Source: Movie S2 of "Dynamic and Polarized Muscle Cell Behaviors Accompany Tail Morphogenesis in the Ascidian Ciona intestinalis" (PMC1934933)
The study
The authors electroporate one-cell Ciona embryos with plasmids encoding fluorescent proteins targeted to parts of the cell, then film muscle cells live in 3D while the tail develops, in wild type embryos and in embryos with disturbed muscle development.

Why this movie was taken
It is part of the wild type description. One living wild type embryo carries two plasmids driven by the snail (sna) promoter, used to label the muscle lineage: GPI-GFP (green, plasma membrane) and H2B-RFP (red, chromatin, so nuclei). Single panel, a 3D rendering of confocal stacks, with the embryo outline dark against grey. Anterior is probably left, as in the paper's figures. The coloured x and y arrows are software axes. The clock is at top right (probably h:min:s); the first and last frames supplied look identical and both read zero, so the film may loop or return to its start. The frame interval for this movie is not stated (30 to 300 s across the study). No scale bar.

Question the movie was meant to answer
What do individual muscle cells do, in shape, position and division, while the tail develops?

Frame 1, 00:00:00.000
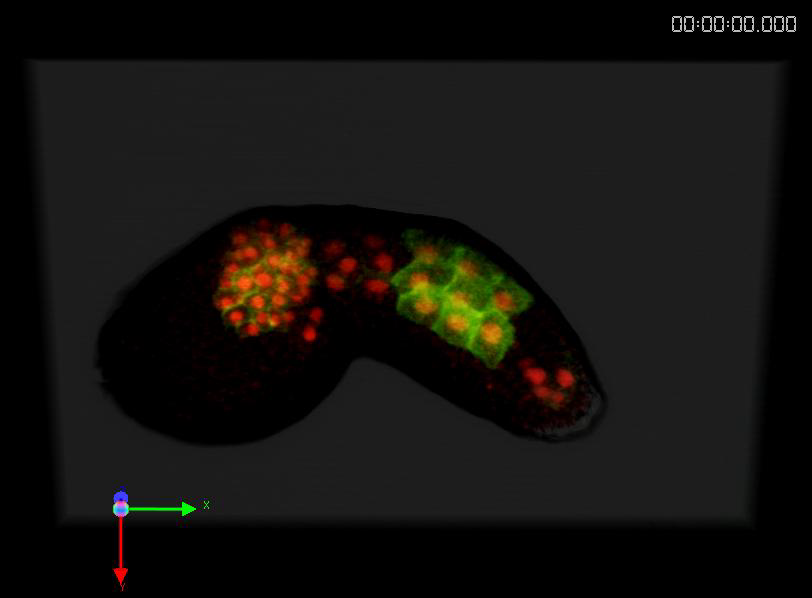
The tail of an ascidian embryo works as a simple swimming machine: a notochord rod flanked on each side by a band of muscle. In Ciona, known lineage work gives about 18 muscle cells per side, arranged in rows, each with one nucleus and mostly finished dividing before the tail extends. Unlike vertebrate fibres, they do not fuse. The band must therefore lengthen with the tail by changing the shape and arrangement of a small fixed set of cells, and the movie tests how each cell contributes.

The embryo is at a tailbud stage, with a rounded trunk and a short, thick tail bent ventrally. About eight flank muscle cells express GPI-GFP strongly, its membrane signal outlining broad, polygonal cells packed edge to edge, not yet clearly elongated along the tail. Each appears to hold one round H2B-RFP nucleus with no condensed mitotic chromatin, as expected of interphase cells. The band probably extends beyond this patch, since electroporated plasmid is inherited mosaically.

The crowded small cells in the posterior trunk are probably mesenchyme, which shares ancestry with muscle and also uses sna. The nuclei at the tail base and tip, with little membrane signal, cannot be assigned confidently; those at the tip may include secondary-lineage muscle.

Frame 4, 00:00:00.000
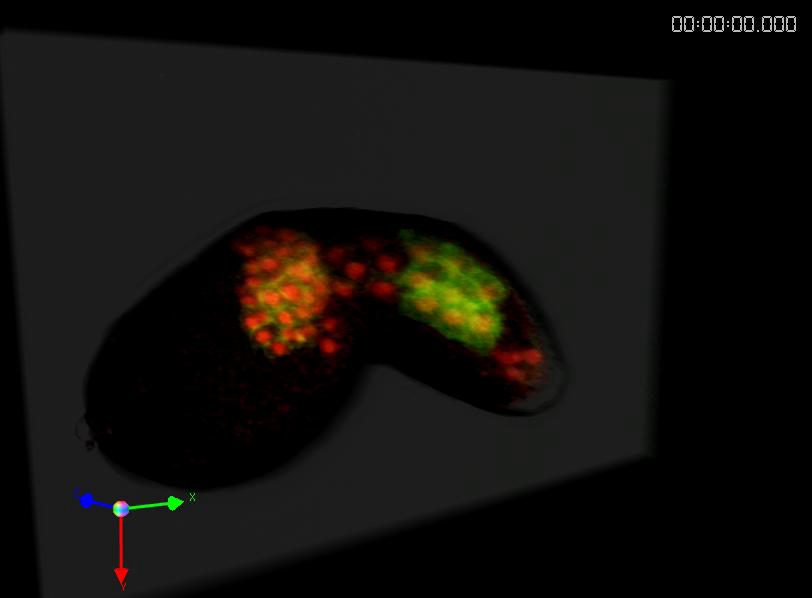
The embryo itself does not develop over this interval: the clock stays at zero while the same volume is turned, so the apparent shortening of the tail and enlargement of the trunk come from viewpoint and perspective. The muscle cells have not contracted, changed shape or exchanged neighbours, and no nucleus has divided.

The turn does hint at how the tissue is built. The GPI-GFP-labelled muscle cells stay together as a coherent patch, their H2B-RFP nuclei still mostly separate, which fits a single-layered sheet along the flank. The trunk cells overlap more in this oblique view, probably because they form a thicker mass, as expected for mesenchyme, although confocal blur in depth exaggerates this. No second strongly GPI-GFP-positive band comes into view on the opposite flank so far, consistent with mosaic plasmid inheritance, though weak signal from deep tissue could also hide one.

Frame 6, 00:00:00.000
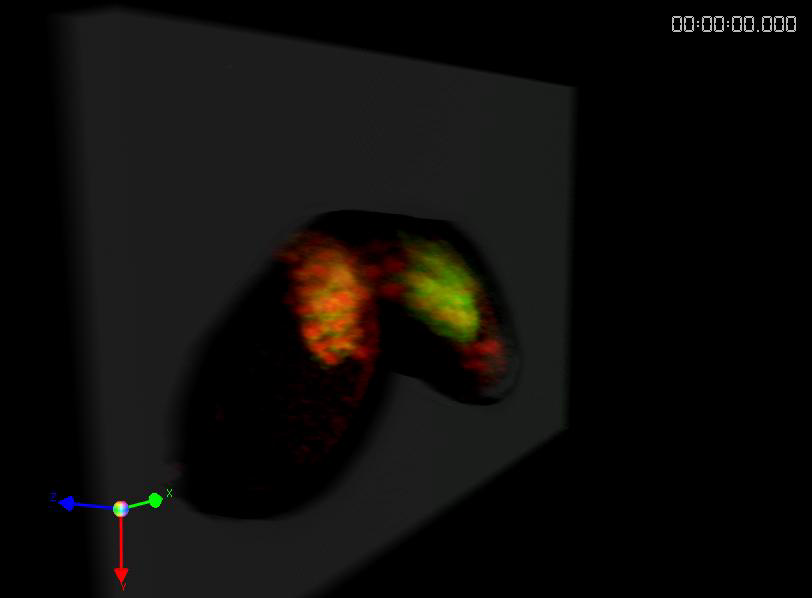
The muscle cells are still at the same developmental moment: the clock reads zero and the whole volume turns further toward an end-on view. The muscle patch now looks narrower and its cells drawn out, but this is foreshortening plus blur in depth. It is not the elongation along the tail that the movie was made to test. The merging of H2B-RFP nuclei with GPI-GFP membranes is likewise overlap along the line of sight, not cell fusion or a change in expression.

The muscle patch and the trunk group lose similar shares of their GPI-GFP width since the last view, about a third each, so this turn does not separate a thin muscle sheet from a thicker mesenchymal mass, and perspective enlarges the nearer trunk. My single-layer reading of the muscle therefore remains tentative. Still no strongly labelled band appears on the far flank, so mosaic inheritance and signal lost in deep tissue both remain possible.

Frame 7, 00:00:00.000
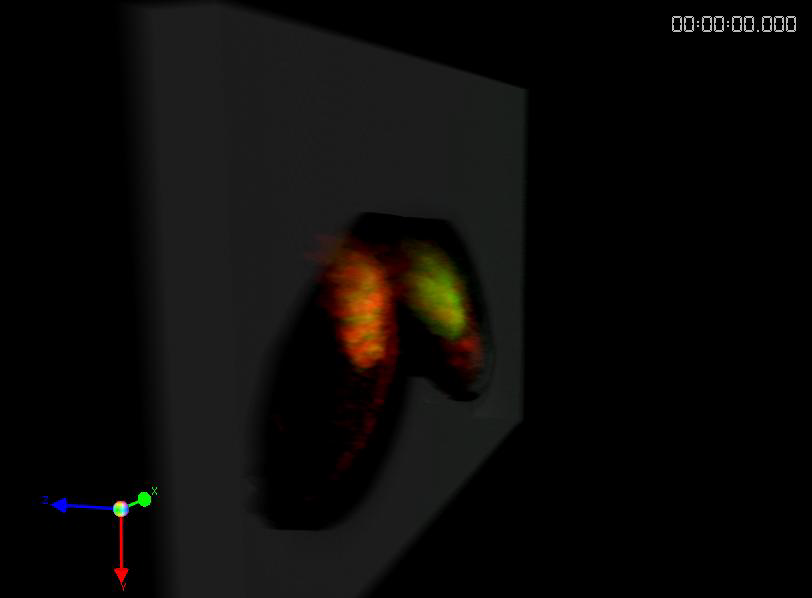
The embryo remains at the same developmental moment: its clock still reads zero, and the turn toward an end-on view accounts for the narrowing of the trunk and tail. The muscle cells show no sign of elongating, rearranging or dividing, though their individual GPI-GFP borders are now too blurred to follow.

The new angle is informative about the trunk. Faint H2B-RFP signal that was scattered across it now collapses into a thin line, so its source lies in a shallow layer. Weakly expressing surface cells, perhaps epidermis, are one possibility; autofluorescence or background near one imaging plane is another.

The muscle patch and the presumed mesenchyme again lose similar fractions of their width, so their relative thickness remains open. H2B-RFP streaks beyond the embryo outline behind the trunk group could be depth blur or real labelled tissue seen at an angle. Still no separate second muscle band can be resolved.

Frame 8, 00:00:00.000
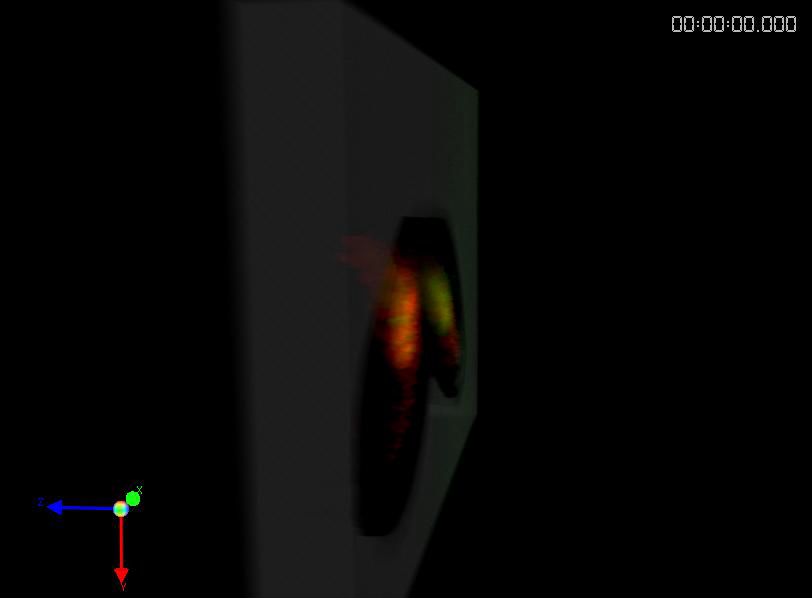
The muscle cells are still held at one developmental moment. The clock reads zero while the volume turns almost edge-on, so the narrow GPI-GFP band does not mean that the cells have lengthened or intercalated, nor does its dimming mean that sna-driven expression has fallen.

This view looks across the depth axis, where a second flank band should separate best from the first. Only one strong GPI-GFP band is resolved in the tail. The imaged volume looks shallow beside the height of the embryo, however, so the opposite flank may lie outside it or where light is lost, and the missing band says little about mosaic plasmid inheritance.

The embryo's blunt-ended silhouette looks extruded through the stack, as a transmitted-light outline would be, so it does not mark the true embryo surface. H2B-RFP streaks outside it, now longer behind the trunk group, may therefore be real tissue as well as blur. The faint trunk signal remains a thin, ragged line, so it is shallow, but its source, epidermis or background, remains unsettled.

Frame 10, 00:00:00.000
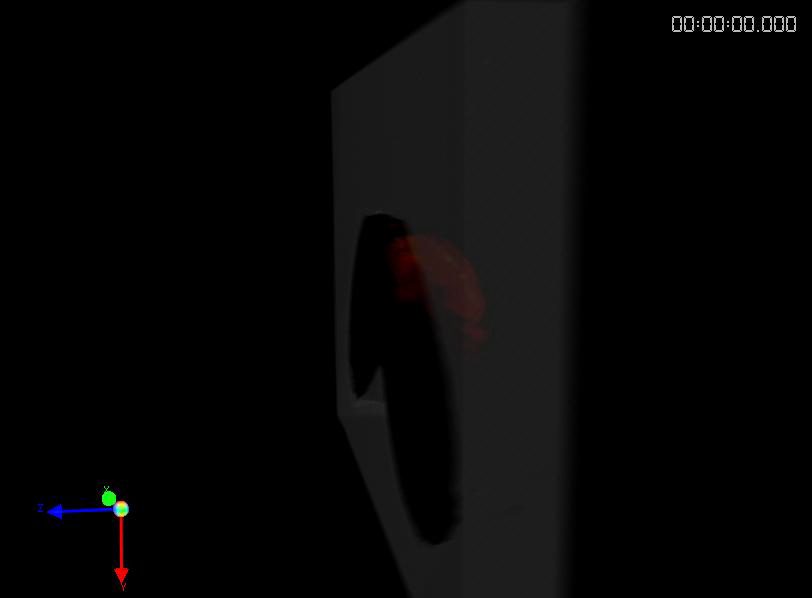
The labelled cells have not lost their markers, although almost all GPI-GFP and most H2B-RFP disappear. The clock still reads zero, and the volume has turned through edge-on to be seen from its opposite side, where the rendered transmitted-light outline probably hides the fluorescence behind it. No division, elongation or neighbour exchange can be inferred.

The H2B-RFP that remains visible forms a continuous, sloping crescent. Seen from the head end, it spans more than half of the imaged depth. Its dorsoventral extent matches the crowded trunk group, and a small separate spot just ventral to it matches the two isolated nuclei there, so it is most likely the presumed mesenchyme. Blur along the depth axis alone would give a straight smear, so the curve suggests a mass lying along a rounded surface.

No second muscle band appears from this side. The known band is hidden too, and if depth is drawn to scale the stack is only about three-quarters as deep as the tail is thick, so the opposite flank may not have been imaged.

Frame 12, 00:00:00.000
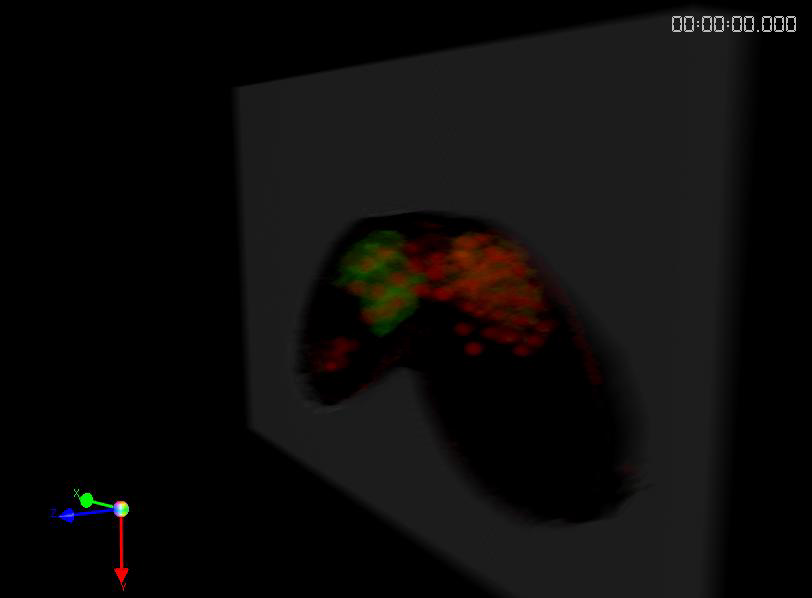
The muscle lineage is still at the same developmental moment. The clock reads zero, and the GPI-GFP patch reappears only because the turn now shows the embryo's opposite face through its outline. The muscle cells are again a compact group in the tail, with separate round H2B-RFP nuclei and no sign of division or elongation. Only one such patch is visible from this side too, but this is the same shallow stack seen from behind, so it adds no evidence for mosaic inheritance; the far flank may simply not have been reached.

The crescent seen edge-on opens into the crowded trunk group, which supports reading it as presumed mesenchyme. A few nuclei lie apart along that group's edge.

Marker balance differs between cells: muscle is GPI-GFP-rich, the trunk group mostly H2B-RFP, and the tail-base and tail-tip nuclei almost entirely so. Both plasmids use the sna promoter, so this may reflect stable histone outlasting membrane GFP where promoter activity is weak, or unequal plasmid inheritance.

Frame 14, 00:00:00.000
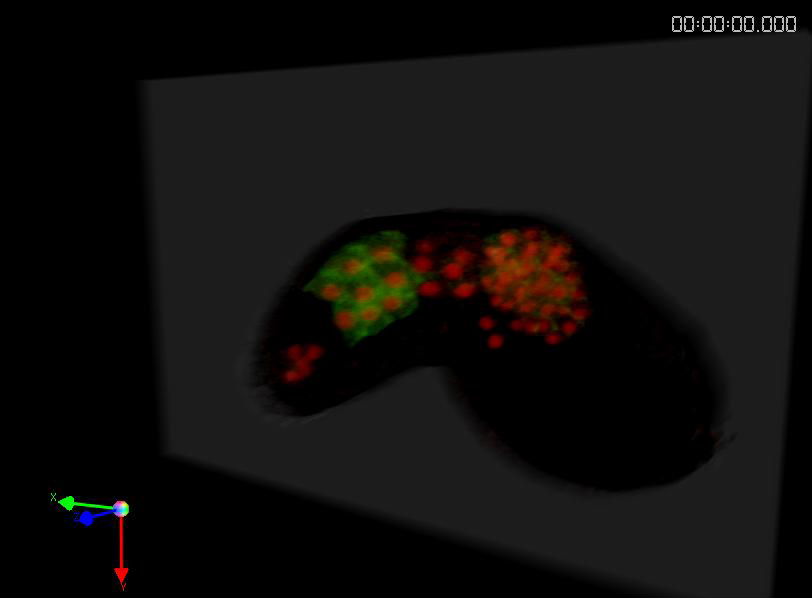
The muscle cells are still held at the same moment, with the clock at zero. As the turn approaches a flat view, the patch resolves into about eight cells, each with one round H2B-RFP nucleus and none showing mitotic chromatin. The nuclei are well separated and roughly staggered in short rows, which fits the known tiling of mononucleate tail muscle. This matches the opening view in mirror image, so it is probably the same flank band seen from its other face.

The presumed mesenchyme packs many more, closer-set nuclei, with faint GPI-GFP between them, so these cells also make the membrane marker. The nuclei at the tail base are spaced more like those of muscle and may be anterior muscle cells with little GPI-GFP. Two nuclei lying apart on the ventral side of the trunk group could be heart precursors, but position alone cannot establish this.

The faint trunk H2B-RFP signal, speckled over the trunk in the opening view, nearly vanishes from this face. That fits a weak layer of tissue or background near the first face, veiled when seen through the volume.

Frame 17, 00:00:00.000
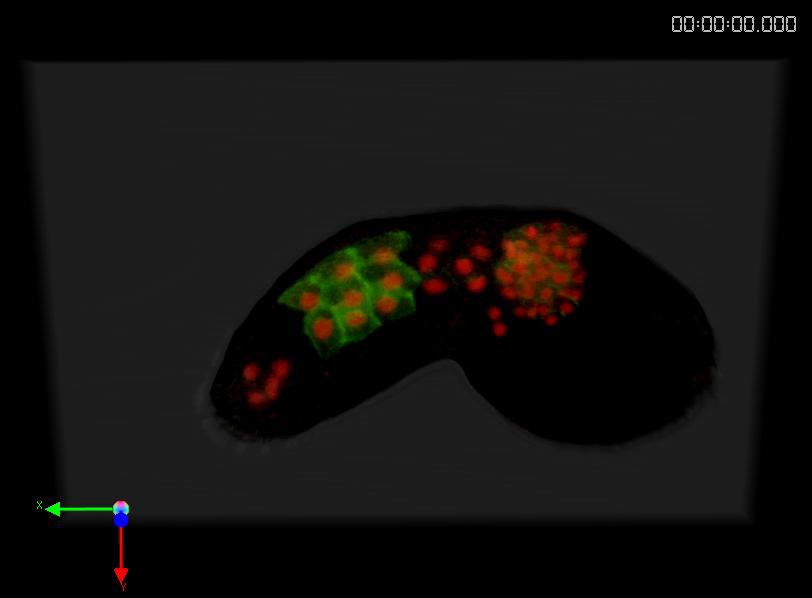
The muscle cells are unchanged, with the clock still at zero, but the turn is now face-on and shows them at single-cell detail. GPI-GFP traces sharp borders around broad polygons that tile without visible gaps, each with one round interphase nucleus. They are not strongly elongated along the tail, so the band's extension at this stage lies mostly ahead. The bright patch ends abruptly along cell borders, as expected if a whole clone inherited the membrane plasmid.

Nuclear counts support this reading tentatively. About eight bright cells, six tail-base nuclei and four or five tip nuclei come close to the 18 muscle cells known per side. Known lineage work assigns eight of these to the B7.4 clone and four to secondary lineages near the tip, but overlapping or far-side nuclei could upset the match. The tail-base nuclei also resemble muscle nuclei in size, whereas the presumed mesenchyme and the two ventral outliers have smaller ones.

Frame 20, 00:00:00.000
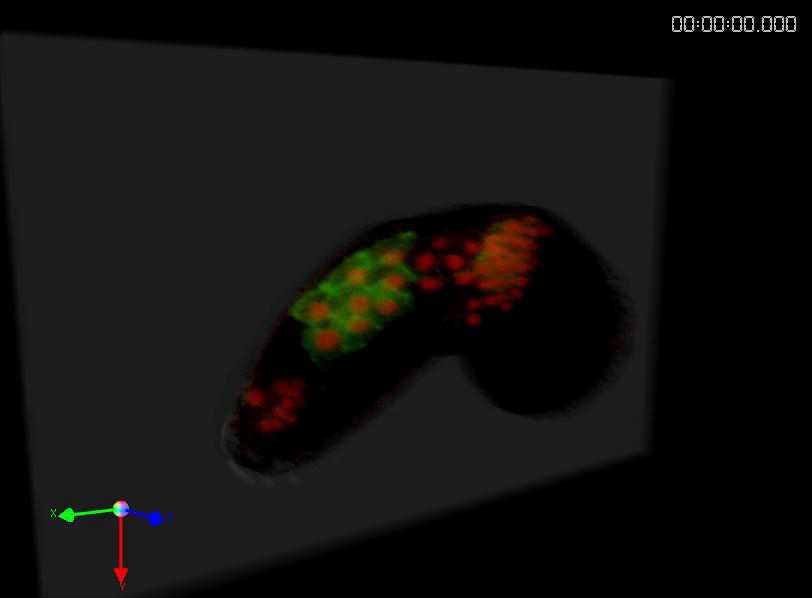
The muscle cells remain at the same developmental moment: the clock still reads zero, and the volume is turning away from face-on again. The narrowing of the trunk and the smearing of the presumed mesenchyme into slanted H2B-RFP streaks are foreshortening and depth blur, not cell movement.

The change of angle does compare depth between groups. In the GPI-GFP-rich patch, the same nuclei keep their staggered pattern and no second set emerges from behind them, which supports a single-layered muscle sheet. The tail-tip nuclei instead spread apart and seem more numerous than face-on, so they probably lie at several depths and may include cells from both sides of the tail. My count of four or five per side there is therefore unreliable, and so is its agreement with the known 18 muscle cells.

The faint H2B-RFP at the trunk's front rim reappears with tilt, as a thin layer would, but its source remains unresolved.

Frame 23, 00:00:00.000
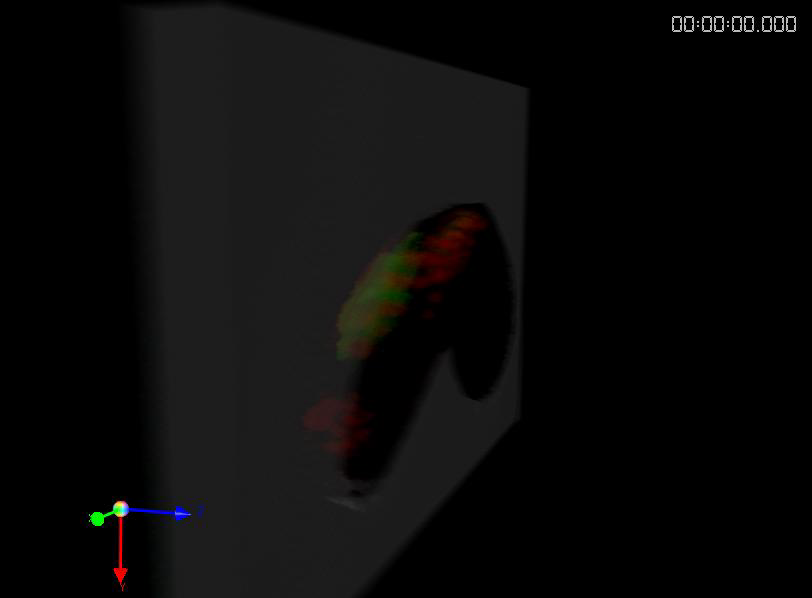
The muscle cells are still held at one developmental moment, with the clock at zero as the volume turns almost edge-on. The narrowing of the GPI-GFP patch is foreshortening, and its dimming comes from the transmitted-light volume now veiling it, so neither means cell elongation or marker loss.

The turn sharpens the picture of the tail tip. A large H2B-RFP nucleus on its dorsal edge, followed by at least one neighbour, shifts away from the smaller, clustered nuclei and becomes a pale smear outside the outline, while the rest of the cluster stays within or along it. This supports my earlier inference that the tip cells lie at several depths. The outlying nuclei shift in the same direction as the muscle patch, so they are probably secondary-lineage muscle on that flank. The smaller, deeper nuclei could be opposite-side muscle or nerve cord, since sna is also active in neural precursors in Ciona.

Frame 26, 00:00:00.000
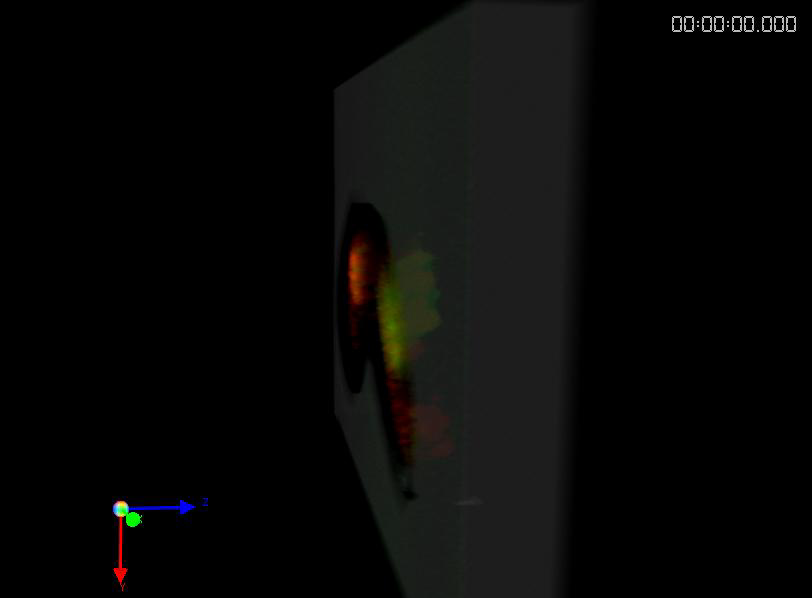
The muscle cells are still held at one developmental moment: the clock reads zero while the volume turns through edge-on, and the fading and return of GPI-GFP reflect veiling by the transmitted-light volume, not changing expression. The bright strip of muscle within the outline and the dim, lobed patch beside it are most likely one band seen partly through the dark outline and partly through the veil, so they should not be read as left and right flanks.

Edge-on from the tail side, the muscle band forms one slanted profile in the part of the stack nearer the first face, and roughly the deepest two-fifths hold no strong signal. No second profile appears, but the stack is shallower than the tail is thick, so the opposite flank may lie beyond it. The slant would fit a sheet following the curved flank, though perspective contributes. The tail-tip nuclei span almost the same depth, without a gap between two groups. This weakens my suggestion that the deeper ones are opposite-side muscle, although left and right cells could lie close together at the tip and blur could merge them.

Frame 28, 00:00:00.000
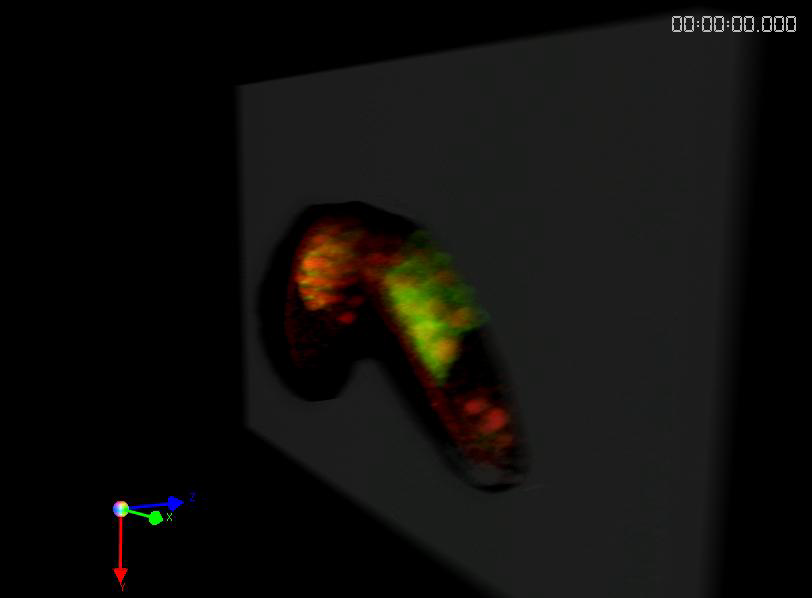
The muscle cells are still held at one developmental moment, with the clock at zero, and the turn away from edge-on settles one question about the band. The bright strip and the dim lobed patch beside it join continuously into a single GPI-GFP patch with separate round H2B-RFP nuclei, supporting one flank band rather than a left and right pair. Its dorsal part stays dimmer, from residual veiling or from lying deeper, rather than from weaker expression: from the opposite face the dorsal cells were as bright as the ventral ones.

At the tail tip, the displaced signal opens into at least two large, round nuclei, whose size fits secondary-lineage muscle. The dark gap between them and the patch could hold unlabelled muscle, or just the bodies of the tip cells, whose borders carry too little GPI-GFP to see.

A thin, weak H2B-RFP line now follows the ventral side of the tail. It resembles the faint trunk rim and could be a weakly labelled surface layer or background; it shows no distinct nuclei that would identify muscle.

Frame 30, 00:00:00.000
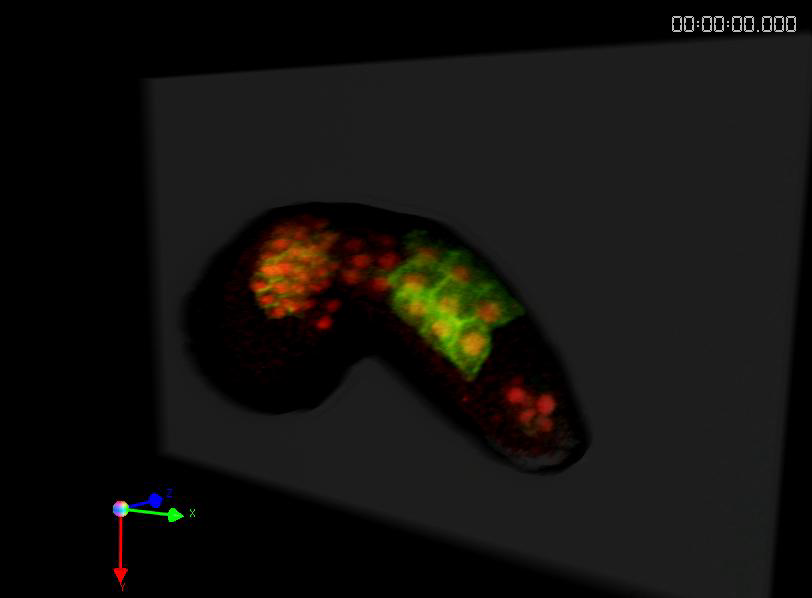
The muscle cells are still held at one developmental moment: the clock reads zero, and the apparent lengthening of the tail and broadening of the muscle patch come from turning back toward a flank view. No cell has stretched, divided or changed neighbours.

The GPI-GFP patch again resolves into about eight broad, closely fitted cells with one round H2B-RFP nucleus each, repeating the count from the opposite face. Its dorsal cells remain dimmer although veiling has lessened. They matched the ventral cells when viewed from the opposite face, so a sheet curving away in depth explains this better than weaker marker expression.

The tail-base nuclei separate into a spaced group reaching the patch's anterior border, which fits anterior muscle continuing the band with little membrane marker. The tail-tip signal condenses into about four nuclei, but their apparent closeness here cannot show that they share one depth. The weak ventral line disperses into faint speckle without nuclei, as a shallow layer or background would.

